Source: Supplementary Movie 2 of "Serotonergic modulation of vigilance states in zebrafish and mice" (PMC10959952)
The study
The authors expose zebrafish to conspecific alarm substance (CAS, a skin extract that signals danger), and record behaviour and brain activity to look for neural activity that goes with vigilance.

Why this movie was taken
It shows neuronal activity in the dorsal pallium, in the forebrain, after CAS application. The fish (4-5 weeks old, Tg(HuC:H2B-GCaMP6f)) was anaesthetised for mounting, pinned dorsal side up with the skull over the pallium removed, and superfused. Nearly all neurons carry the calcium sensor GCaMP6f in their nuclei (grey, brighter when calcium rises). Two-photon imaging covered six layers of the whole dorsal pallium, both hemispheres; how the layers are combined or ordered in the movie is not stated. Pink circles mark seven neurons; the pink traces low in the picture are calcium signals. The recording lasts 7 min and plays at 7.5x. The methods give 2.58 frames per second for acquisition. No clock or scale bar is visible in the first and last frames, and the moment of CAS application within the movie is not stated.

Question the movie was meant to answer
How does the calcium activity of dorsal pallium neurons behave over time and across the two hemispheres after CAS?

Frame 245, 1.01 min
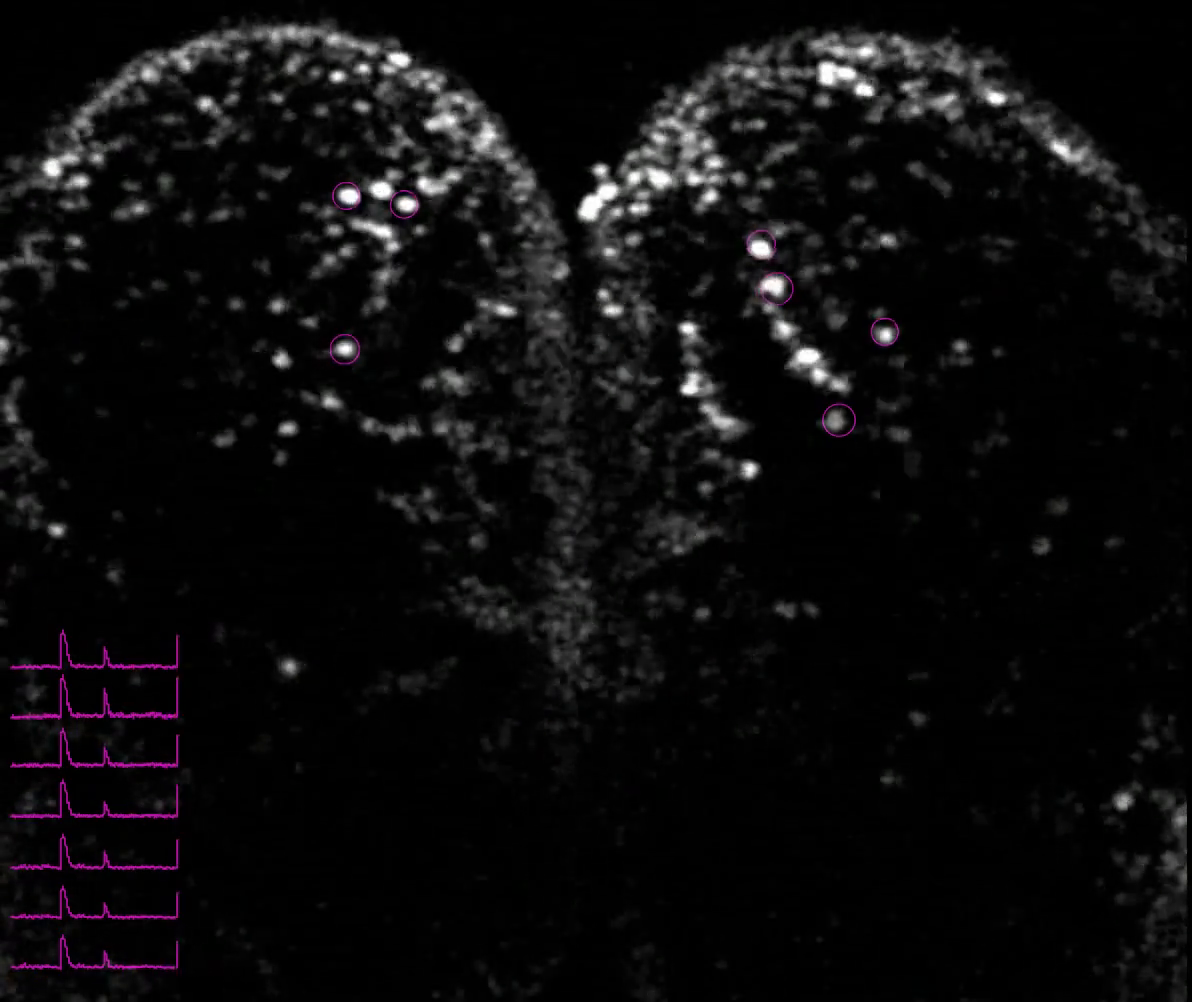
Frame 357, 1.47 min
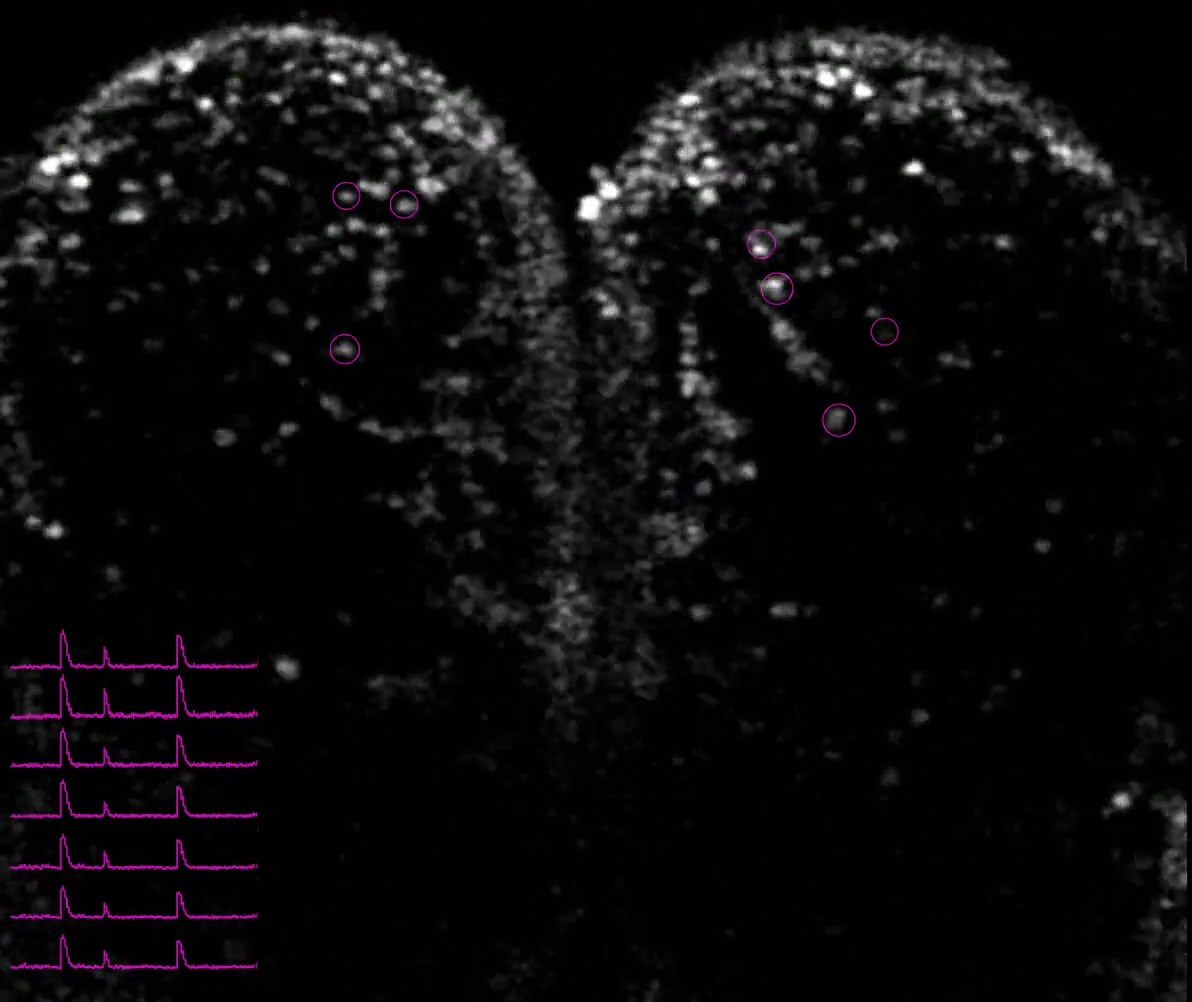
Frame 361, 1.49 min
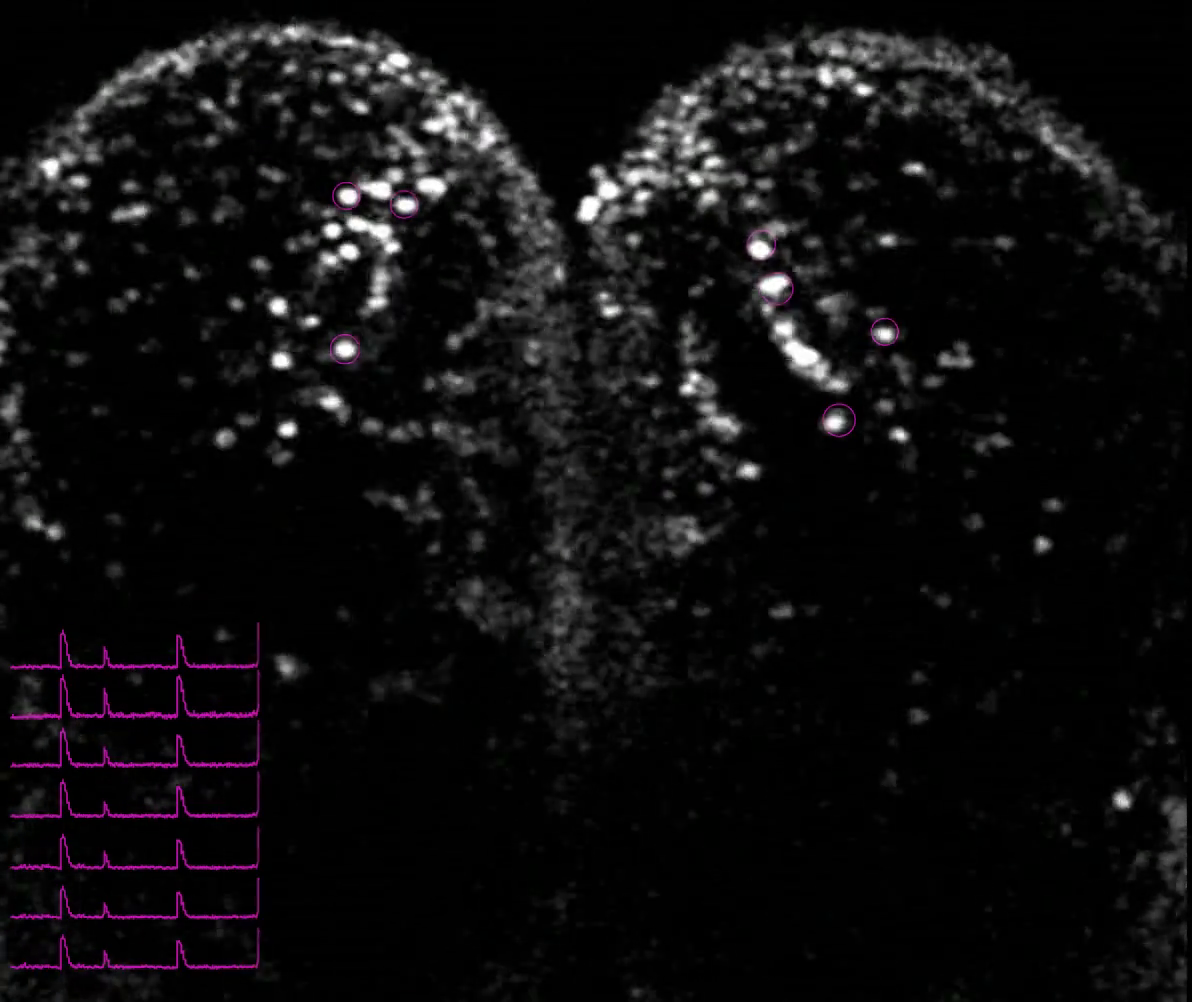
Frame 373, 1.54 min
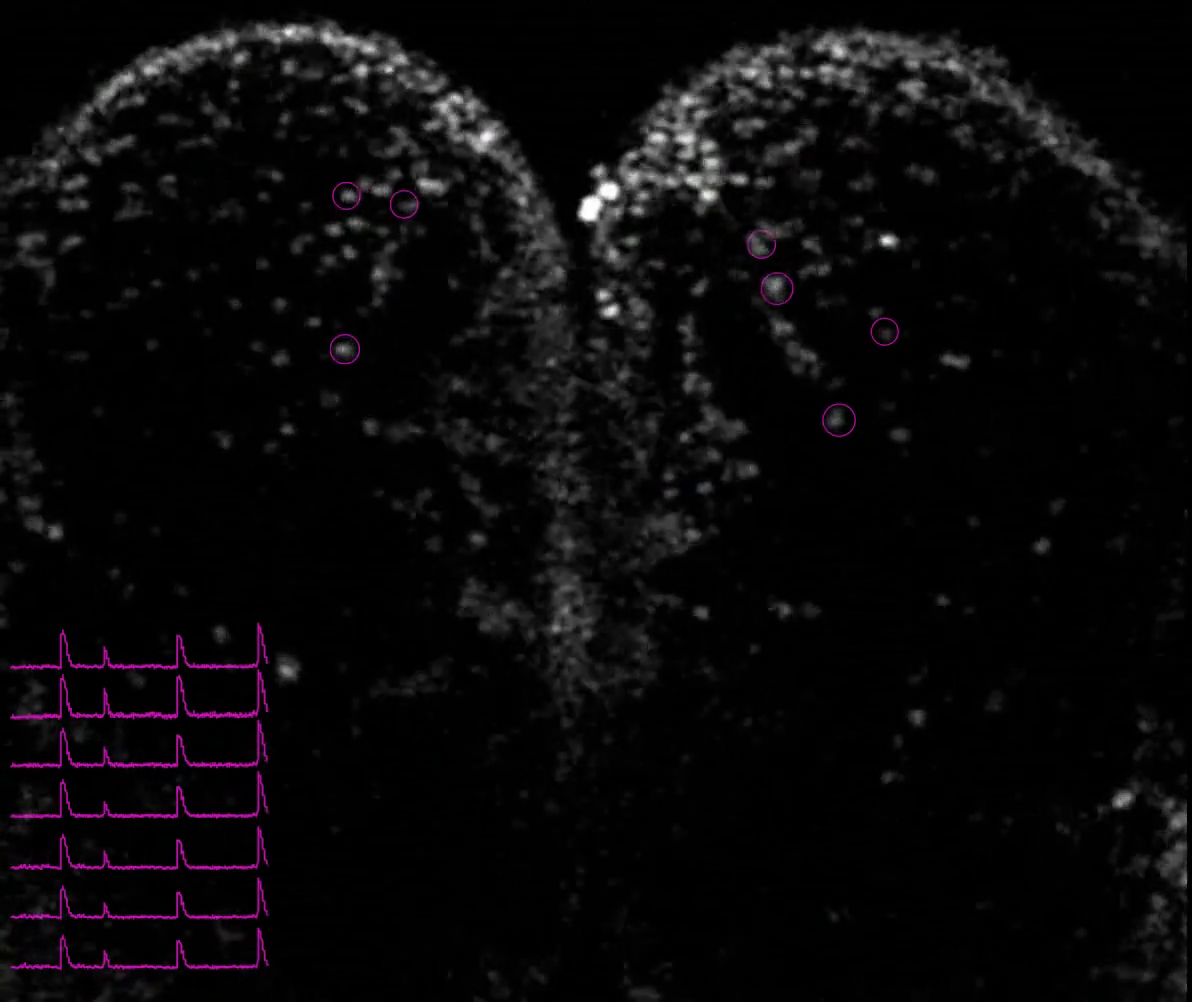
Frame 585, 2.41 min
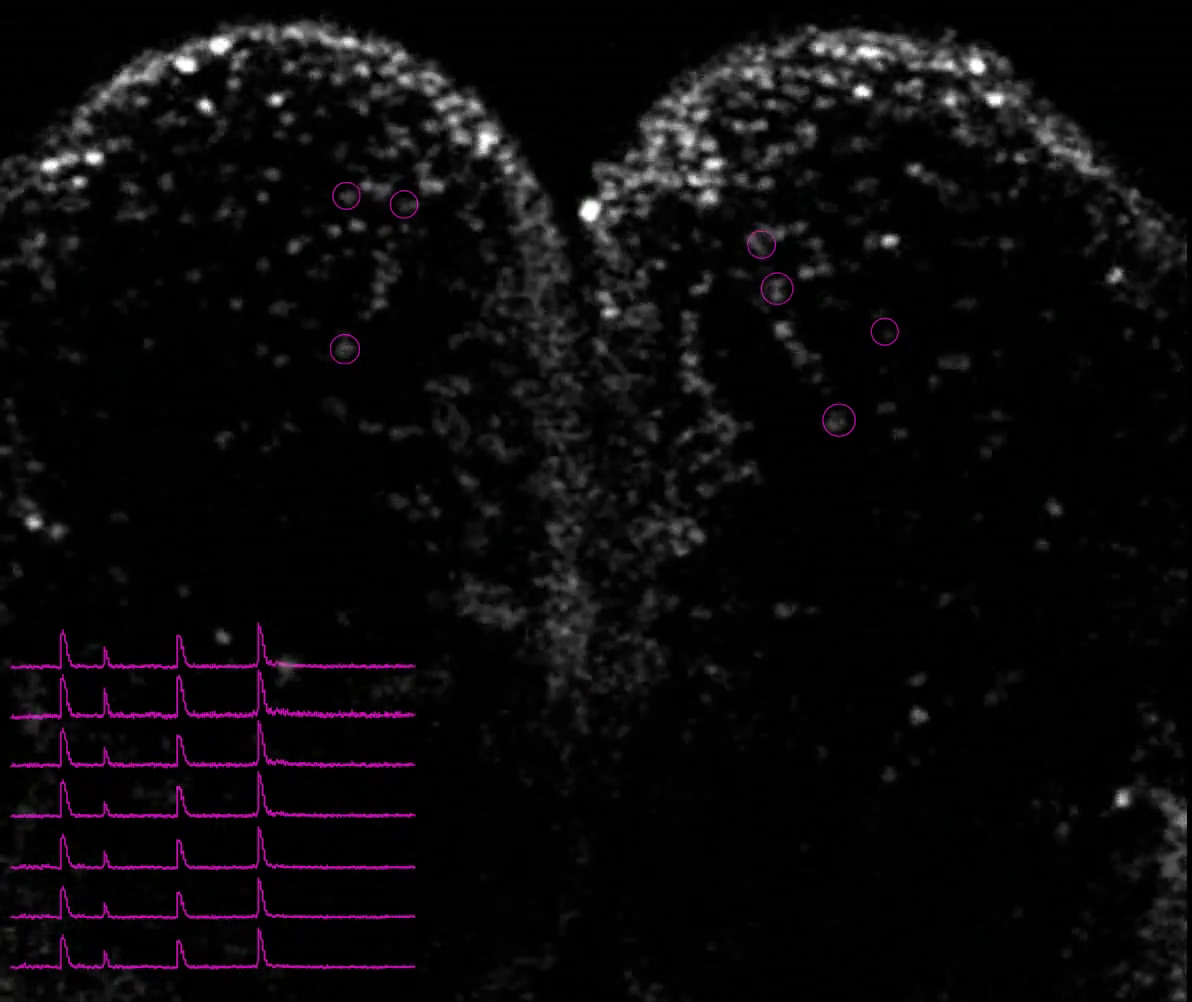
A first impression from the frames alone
Bursts recruit more neurons over the recording while core trace height plateaus and bursts become rarer. At 1.00 min the burst involves the circled cells and a few neighbours. At 1.49 and 2.71 min it covers clearly more cells, and at 5.55 min it is the widest and brightest seen, reaching many cells up to the medial rim. The sixth burst (4.16 min) spreads less than the fifth, so growth is not strictly monotonic. Trace heights barely change after the fourth burst. Spread and core response are therefore separate variables. Inference: the outer network may become easier to recruit (potentiation, falling inhibition, a kindling-like process) while the trigger becomes rarer. The eighth burst at 6.73 min then collapses to a few cells, so the trend is not simple.

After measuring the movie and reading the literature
Alarm-evoked bursts vary widely in neuron number
In one zebrafish forebrain after an alarm chemical, eight synchronous bursts drew in very different numbers of neurons (18 to 366 of 663 measured) without growing steadily over time, and the source paper already plots what appear to be the same eight events for 30 chosen neurons.

After alarm substance, neurons of the zebrafish dorsal pallium light up together in brief bursts. The first reader proposed that bursts spread to more cells over seven minutes while the core levels off, and suggested a kindling-like process. Cause cannot be tested here: there is one fish, no raw layers, no control imaging movie, and no measure of inhibition, synaptic strength or serotonin.

The variation in spread is real. Of 663 nuclei, the eight bursts recruit 166, 80, 129, 179, 366, 226, 319 and 18, against 7 in a typical quiet window and 20 at most. The eighth is not above that null by count. The order holds by area, after local-contrast correction, and in 480 cells that never saturate. Of 151 cells first recruited in the fifth burst, 63 return in the sixth, 111 in the seventh and 3 in the eighth.

The described trend is mostly wrong. The first burst, which the reader did not count, matches the fourth; the fifth, not the seventh, is widest, because its stills were taken after its peak. Across eight bursts there is no rank trend (rho 0.19). Core height and spread track each other in the two traces that could be read cleanly (rho 0.90, 0.95), although the core changes little among large bursts.

Membership is graded. Core cells chosen from bursts one and three (57) take part almost fully in four of six other bursts, half in the second, and only 7 in the eighth. Participation forms a continuum, so I withdraw a two-tier picture. Membership does shift: right-rim cells (16) respond strongly in bursts five and seven but weakly in four and six, while core cells (14 unsaturated) do not follow. Slow drift and some scattered light remain concerns.

Fig. 2d's second post-CAS segment matches the timing of all eight events. The movie therefore very probably begins minutes after CAS. In that figure the first burst is already among the tallest in most plotted cells, and later segments vary, which speaks against progressive kindling. Fewer events with time is reported in Fig. 2h.

My preferred reading, inferred at about 55%, is ordinary variation partly set by recovery, as known in cultured cortex (PMC3240185). Burst size follows the preceding gap in bursts two to seven (rho 0.77, p=0.07), but the eighth burst and Fig. 3p disagree.

What is left as new is a per-burst cell count and its location in one fish, so I score it low.

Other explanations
1. Lasting potentiation, falling inhibition or kindling (first reader): about 10%. For: 111 of 151 cells first recruited in B5 return in B7; the pattern changes and is not simply scaled. Against: only 63 of 151 return in B6 and 3 in B8; B1 equals B4; the first post-CAS burst in Fig. 2d is already large. Inhibition and synaptic strength untested here; the paper saw no change in GABAergic firing after CAS.

2. Changing serotonin drive sets size and rate: about 20%. For: the paper links falling 5-HT to fewer events. Against: in B1-B7 size rises while rate falls. Not measured in this fish.

3. Slow focus drift contributes to the right-rim gain: about 10% as the main cause. For: correlation loss and drift; the right rim is the part that changes most. Against: right rim goes 0.09 (B4), 1.0 (B5), 0.22 (B6), 0.85 (B7), 0.09 (B8), up and down not steady; the 100 steady-baseline cells show 26, 13, 19, 28, 66, 28, 49, 2.

4. Saturation, display or sampling as the whole cause: about 5%. The order holds in 480 unsaturated cells and by area. It does explain the reader's B5/B7 ranking and may flatten the core.

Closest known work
PMC10959952 (source, opened): the same events; plots chosen single cells and event rate. Left as new: the count per burst (18 to 366 of 663) and where added cells lie.

PMC3240185 (opened), nearest other paper: in cultured rat cortical networks the preceding interval best predicts burst length, and 30% more spikes per burst came with 75% longer intervals, read as depression and recovery. Same kind of size-interval rule; differs in preparation and in measuring length and spikes. Here the rule is weaker and broken by B8.

PMC6424556 (passages opened): PTZ seizures in larval zebrafish, one to two synchronous events per minute starting in telencephalon; studies onset order, not burst-to-burst cell number.

PMC11471146 (searched within, no matching passage): larval telencephalon response to alarm cue; abstract only.

Not opened: PMC1857824, PMC6554329 (abstracts). PMC6762295 unavailable. Seven searches found no count of pallial neurons per CAS burst; a limited open collection.

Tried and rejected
- Steady growth over eight bursts: rho 0.19.
- Core plus separate outer tier (my earlier draft): participation is a continuum, so withdrawn. 'Core in seven of eight' also withdrawn.
- Uniform gain change: core and rim move in opposite directions from B4 to B7. The 58-cell outer ratios (0.15-0.19 in B1-B4) are biased because those cells were chosen as silent then, so I rely on the position-based groups.
- Right bias only in large bursts: not upheld. Right/left summed response is 0.55, 0.86, 0.82, 0.60, 0.98, 0.77, 1.04, 0.69.
- Whole-field light leak: image corner steady at 1 grey level or less, but tissue-free-looking deep area rises about 2 to 3 levels in B5 and B7.
- Saturation making the spread: order holds in 480 unsaturated cells.
- Burst movement: shifts of at most 1.3 px.
- Strict gap rule: broken by B8 and Fig. 3p.
- Automatic reading of pink traces failed where rows overlap or hit the search limit; two rows used.

